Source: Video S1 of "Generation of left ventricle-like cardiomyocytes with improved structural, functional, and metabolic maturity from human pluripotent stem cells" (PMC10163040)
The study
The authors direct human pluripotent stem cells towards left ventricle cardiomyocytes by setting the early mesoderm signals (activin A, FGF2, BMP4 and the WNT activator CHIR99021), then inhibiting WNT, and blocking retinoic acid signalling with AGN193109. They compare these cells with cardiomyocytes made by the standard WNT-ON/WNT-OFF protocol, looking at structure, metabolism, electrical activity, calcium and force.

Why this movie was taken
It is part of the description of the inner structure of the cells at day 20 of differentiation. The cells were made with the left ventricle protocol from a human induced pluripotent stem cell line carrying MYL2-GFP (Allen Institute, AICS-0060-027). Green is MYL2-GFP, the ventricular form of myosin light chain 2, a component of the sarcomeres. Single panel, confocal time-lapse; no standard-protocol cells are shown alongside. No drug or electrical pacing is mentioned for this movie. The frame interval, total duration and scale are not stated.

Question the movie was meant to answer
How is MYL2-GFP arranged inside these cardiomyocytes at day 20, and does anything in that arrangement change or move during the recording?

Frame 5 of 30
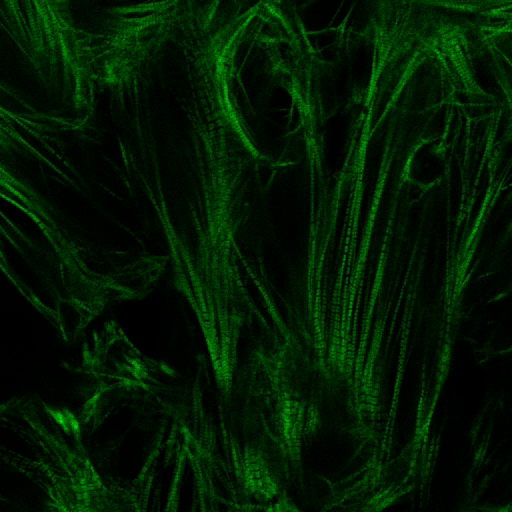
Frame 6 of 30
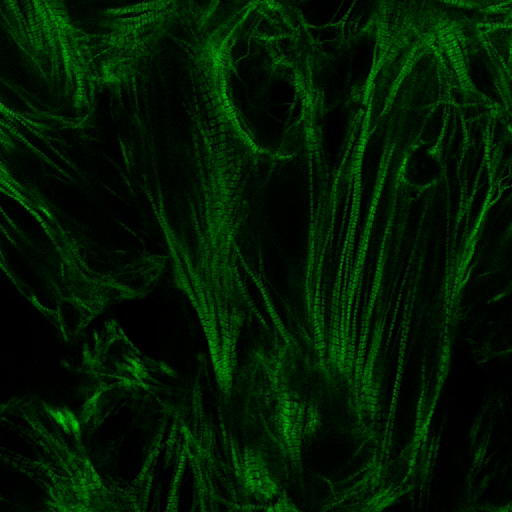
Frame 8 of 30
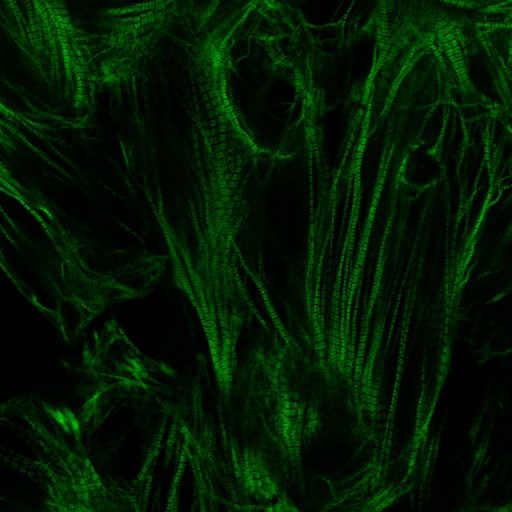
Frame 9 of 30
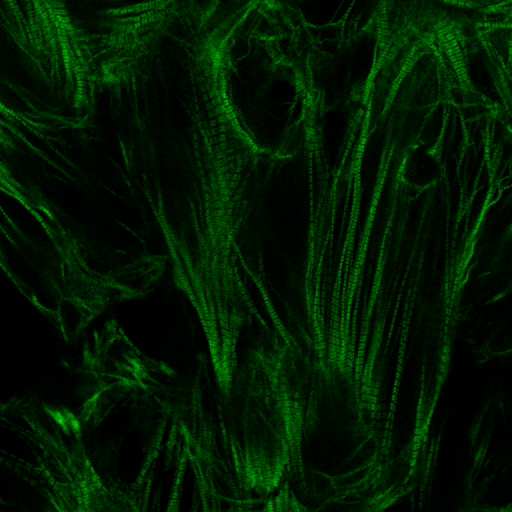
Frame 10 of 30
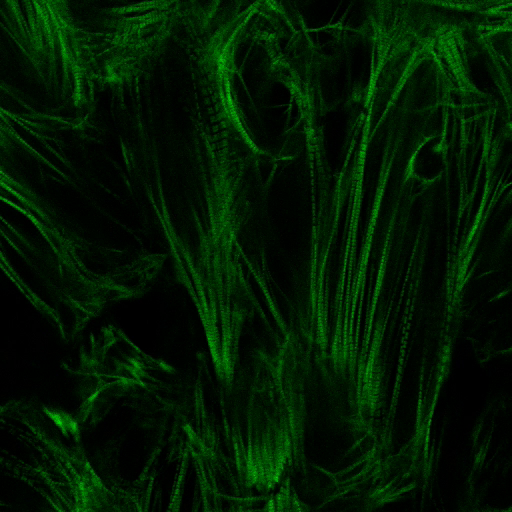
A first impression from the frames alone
Single sarcomeres open extra-wide gaps only during relaxation. Seen: in frames 5 and 11 a few sites open gaps in MYL2-GFP that are deeper and wider than resting I-bands, while neighbours on the same fibril stay finely banded. The gaps are absent at rest and in frames 4 and 10, and closed again by frames 6 and 12. Known: single-sarcomere overextension late in contraction has been described in other stem-cell-derived cardiomyocytes (PMC13574337). Inference: sarcomeres in series release force unevenly, so the first to weaken are stretched by those still active, then pulled back by passive elements such as titin. The gaps appear in intact bundles inside a coupled sheet, where side-to-side links between fibrils might have been expected to prevent them.

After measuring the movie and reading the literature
Some heart-muscle units overstretch briefly during each beat
In one stretch of one muscle fibril in lab-grown human heart cells, a few neighbouring units were about a fifth longer than at rest during relaxation in all five recorded beats and normal again in the next frame; dark gaps opened at other sites too, but extra length was less consistent there.

Sarcomeres in series need not lengthen together when a heart cell relaxes. The first reader saw gaps open in MYL2-GFP fibrils and inferred overextended sarcomeres. What is missing comes first: I could not show that neighbours on the same fibril were shorter at that instant, because the period fit there is unstable even at rest, and there is no z-stack, Z-disc label or fast sampling.

The gaps are real. They appear in 5 of 5 relaxing frames and are largely gone at peak contraction and one frame later. On one thin segment beside the bundle the stripe period rises from 7.1-7.5 px at rest to 8.4-9.4 px in 5 of 5 beats and returns to 7.1-7.6 px in the three following frames measured. Bright bands keep their intensity while the gaps darken, as expected if I-bands lengthen.

Applied to every traced fibril, the same test is much less uniform. Of 11 overlapping windows with a stable resting period, 4 were longer in at least three of five beats, two on P3 and two on P2, and one of the P2 windows is unreliable because it also fails at peak contraction. P1 and P5 do not support lengthening. Deep gaps form runs of neighbours on P3 in 5/5 beats and on P1 in 3/5, but are single on P2. Some open at contraction onset in frames 21 and 27. So 'single' holds only in places, and 'only during relaxation' does not hold.

Displacement measurements do not settle it. Optical flow finds about 1 px of separation along the segment where 5-6 px would be expected, while patch matching finds +1 to +11 px with near-equal rival peaks; regular stripes make both ambiguous. Scan distortion would need far more motion than is seen and should lengthen fibril P5, which it does not. A focus change could deepen gaps but hardly raise the spacing.

The best reading is that weaker sarcomeres yield as force falls, about 0.75 for this segment. Uneven force, and recoil by titin, are inferences; nothing mechanical was measured.

The paper uses the video only to show well-defined sarcomeres; Figures 3, S2 and S4 are static. PMC13574337 already describes end-of-contraction popping in human stem-cell-derived cardiomyocytes, sarcomere 'give' is established in isolated myofibrils, and non-uniform lengths occur in intact heart. What remains is one segment, in one movie, that yields in the same place in all five beats: a small new case of a known behaviour.

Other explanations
1. Line-scan distortion (about 0.05). For: frames 3 and 9 move only at the bottom, frames 5 and 11 mostly at the top, so scan time matters. Against: +20% over about 50 rows needs roughly 8-10 px of downward motion during those rows; flow there is about 1 px or less, and neighbour P5 on overlapping rows is not lengthened. Flow is itself limited by stripe ambiguity.
2. Focus or tilt change (about 0.10). For: single plane; mean P3 intensity falls from 62-66 to 50-59, mostly in the gaps. Against: bright bands are kept, and +20% would need a rest tilt near 34 degrees.
3. Stripe mis-assignment, tracing or noise (about 0.05 for P3, much higher for P1 and P2). For: low flow separation and ambiguous patch matches, unstable windows and peak-phase outliers. Against: spacing, fundamental and second harmonic agree on P3 in 5/5 beats.
4. Delayed or missing activation of that segment, passively stretched by active neighbours. It is a variant of the main reading as to cause, not excluded; gaps at contraction onset in frames 21 and 27 would fit it.

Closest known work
Nearest: PMC13574337 (eLife 2026, opened). Human iPSC-cardiomyocytes, ACTN2-Citrine, 66 Hz: overextension ('popping') often at the end of contraction, in a subset of sarcomeres, largely stochastic with some static part. Same kind of event and timing. Differs: Z-disc label, patterned soft gels, true tracking of many cells. Left as new here: only that one segment in a confluent MYL2-GFP culture does it in 5/5 beats as a run of neighbours.
PMC7932984 (opened): fast relaxation of isolated myofibrils starts when a few weaker sarcomeres lengthen. PMC13057215 (opened): non-uniform sarcomere lengths in frozen intact rat heart; tug-of-war in vivo cited, so coupling in tissue is not known to prevent it. PMC12784218 (opened): regional heterogeneity in muscle bundles. PMC8493835 (mouse heart in vivo): could not be opened.

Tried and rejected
Whole-field gap counts: static gaps mask any effect outside the bundle. Widths over all minima: not discriminating. P4 trace jumped fibrils. Mann-Whitney p of 4e-8 not relied on: spacings are not independent and peak picking drops weak stripes. Profile correlations between beats fall in relaxing frames (P1 0.76 to 0.29, P2 0.85 to 0.42, P3 0.77 to 0.55), but phase drift and tracing error contribute, so no claim of randomness is made. Two statements in my first draft are withdrawn: that other units on the same fibril were shown to stay short, and that gaps are mostly in runs on all fibrils. No scale, so no micrometres.

